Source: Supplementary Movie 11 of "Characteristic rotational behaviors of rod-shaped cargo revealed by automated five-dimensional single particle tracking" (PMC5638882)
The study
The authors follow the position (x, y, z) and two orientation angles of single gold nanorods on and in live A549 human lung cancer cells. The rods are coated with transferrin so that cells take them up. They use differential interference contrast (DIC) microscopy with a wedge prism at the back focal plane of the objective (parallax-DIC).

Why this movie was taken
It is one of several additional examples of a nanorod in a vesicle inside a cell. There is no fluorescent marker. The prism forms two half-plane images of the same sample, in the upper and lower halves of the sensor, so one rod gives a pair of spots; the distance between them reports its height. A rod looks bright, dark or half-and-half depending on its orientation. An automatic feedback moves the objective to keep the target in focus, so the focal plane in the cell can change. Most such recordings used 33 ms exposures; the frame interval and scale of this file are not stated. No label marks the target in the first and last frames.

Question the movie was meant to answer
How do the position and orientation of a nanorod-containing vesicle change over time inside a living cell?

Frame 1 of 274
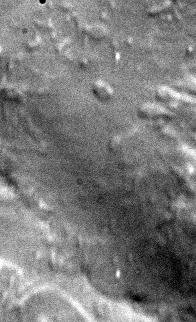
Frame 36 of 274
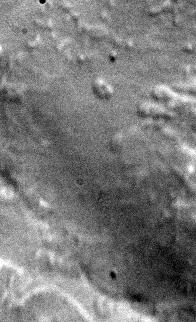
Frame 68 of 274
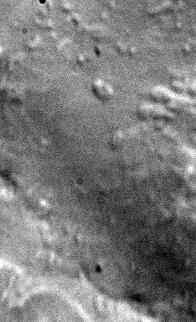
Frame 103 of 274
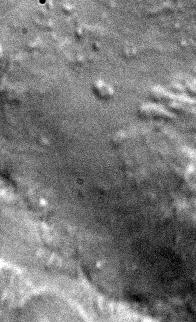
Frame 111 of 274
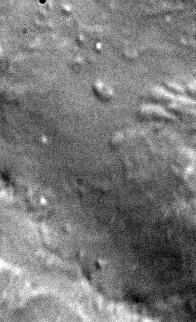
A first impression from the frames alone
Rotation is restrained in the slow tail of the outward move and released as the vesicle parks. Seen: during the fast part of the move (to about frame 43) the rod flickers. From 44 to 69 both images stay dark almost throughout while the vesicle still creeps. By 71-79 both are bright, and by 86 strongly dark. So the quiet spell coincides with slowing, not with the fastest transport or the full stop. Inference: the slow tail may be a load-bearing state in which several motors or a tightening tether grip the vesicle and block swivelling. Letting go at one contact would free rotation while a flexible hold keeps the position. Against a general rule: the return creep (225-258) occurs with turning. Single case; the rod may also be stuck or loose inside the lumen.

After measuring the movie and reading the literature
One vesicle's rod goes quiet after a run
In one recorded vesicle, a gold rod that usually flickers as it turns stayed dark, and so did not turn widely, for about 25 to 33 frames as a fast run slowed; what held it is unknown, and other recordings do not show that this is a rule.

The cause proposed by the first reader cannot be tested here: there is no angle calibration for this file, no motor or microtubule label and no perturbation. The test that could be run, speed against contrast variability over the whole film, found no link. What survives is one well-measured event in one vesicle.

The rod flickers while the vesicle waits and as its run begins, then stays dark in both half-images. Frames 44-69 are the least variable 26-frame stretch (SD 26, median 59), and the dark run of 33 frames in the mean is the longest one-sign run; the next is 14. Surrogates reach such a run with p about 0.001, though the window-variance test gives p = 0.07, and the spell was chosen after viewing. Dark pixels are partly clipped, yet integrated contrast ranks the stretch second quietest, and the authors' own trace shows it.

The timing needs correction. Darkness starts at frames 36-38, within the fast phase, and much of the spell is nearly stationary. It ends near frame 70, close to a modest sideways move of about 5 pixels that in the published trace may come slightly later. A shorter quiet dark spell recurs while the vesicle is parked. So 'released as the vesicle parks' does not hold.

Wide turning stopped; rocking within roughly 30 degrees of the dark axis, or spin about the rod's own axis, would not show. A transient hold on rod or vesicle is the likeliest reading, about even odds. Several motors under load or a tether is only one form of it. No backward recoil is seen, unlike tethered axonal endosomes.

Elsewhere the pattern is not a rule. Of 12 steady spells in four movies, 2 go with a large displacement. Movie 10 has a dark pause after a hop (frames 136-147), but after one bright frame the rod is dark again, and its steadiest spell precedes its runs. Movie 12 is ambiguous; Movie 8 does not fit.

The paper plots the episode in Supplementary Fig. 12 without comment and already suggests that weaker motor tension permits rotation. Later work ties stepwise endosome rotation to motor exchange. Three relevant papers could not be opened. What is new is only a description of one spell and its timing.

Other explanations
1. Contrast-insensitive range (about 20%): the rod rocks about the dark axis. An uncalibrated fourth-root estimate gives 29 ± 9 (upper) and 25 ± 9 degrees (lower), range 14-45, in 44-69 against 46-52 ± 12-17 degrees later. Wide turning is excluded; rocking within roughly 30 degrees and spin about the long axis are not.
2. Chance long dwell of slow rotational diffusion (about 15%): one spell picked after viewing, window-SD p = 0.07, and steady spells in other movies mostly unrelated to runs. Against: run-length p about 0.001.
3. Rod stuck to and then loosened from the lumen wall with the vesicle free (about 10%): not separable here; the paper's statement on wrapped rods argues against it.
4. Focus or display artefact (under 5%): both halves are dark, half-image separation is 218.2 ± 1.0 px, and the published trace agrees.

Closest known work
Nearest opened: PMC5638882 (source; passages, figures, supplement): same trace plotted and the same idea that tension restrains rotation. Left as new: only the description of this one spell and its timing.

PMC11304332 (passages opened): nanorods in endosomes rotate in discontinuous steps in run and pause, with larger azimuth steps in runs (35.8 vs 25.1 degrees), read as motor exchange; it cites Kaplan et al. 2018 for more rotation after reversals. Differs: population statistics; no quiet deceleration phase in the passages read.

PMC4674899 (passages opened): tethered endosomes stall gradually under dynein load and recoil on detachment. Differs: no orientation measured; we see no backward recoil.

PMC9767927 (search abstract only, not opened): kinesin-coated nanorods yaw in vitro.

Could not be opened: PMC6026372, PMC8355216, PMC5846296. A direct precedent may lie there.

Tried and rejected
General speed-rotation coupling: not found; other movies gave r = 0.16, -0.15 and 0.61 with mixed tracking quality. Clipping, drift and repeated frames: checked, not sufficient. Release on parking: not supported, because a modest sideways move follows and a short quiet spell recurs while parked. A looser one-sign rule that bridges single-frame gaps finds spells of comparable length in this movie (bright 137-174, dark 190-216), but they are not quiet (SD 69 and 58). In Movie 10 the steadiest spell is frames 59-122 (bright, SD 13), before its fast runs; in Movie 12 a steady dark spell (51-61, SD 20) occurs while moving. Both go against a post-run rule. Movie 12's upper image is contaminated by a ridge, and Movie 10's track is lost after about frame 153. Angle calibration of this file was not possible. No tool calls remained for further tests at this revision.

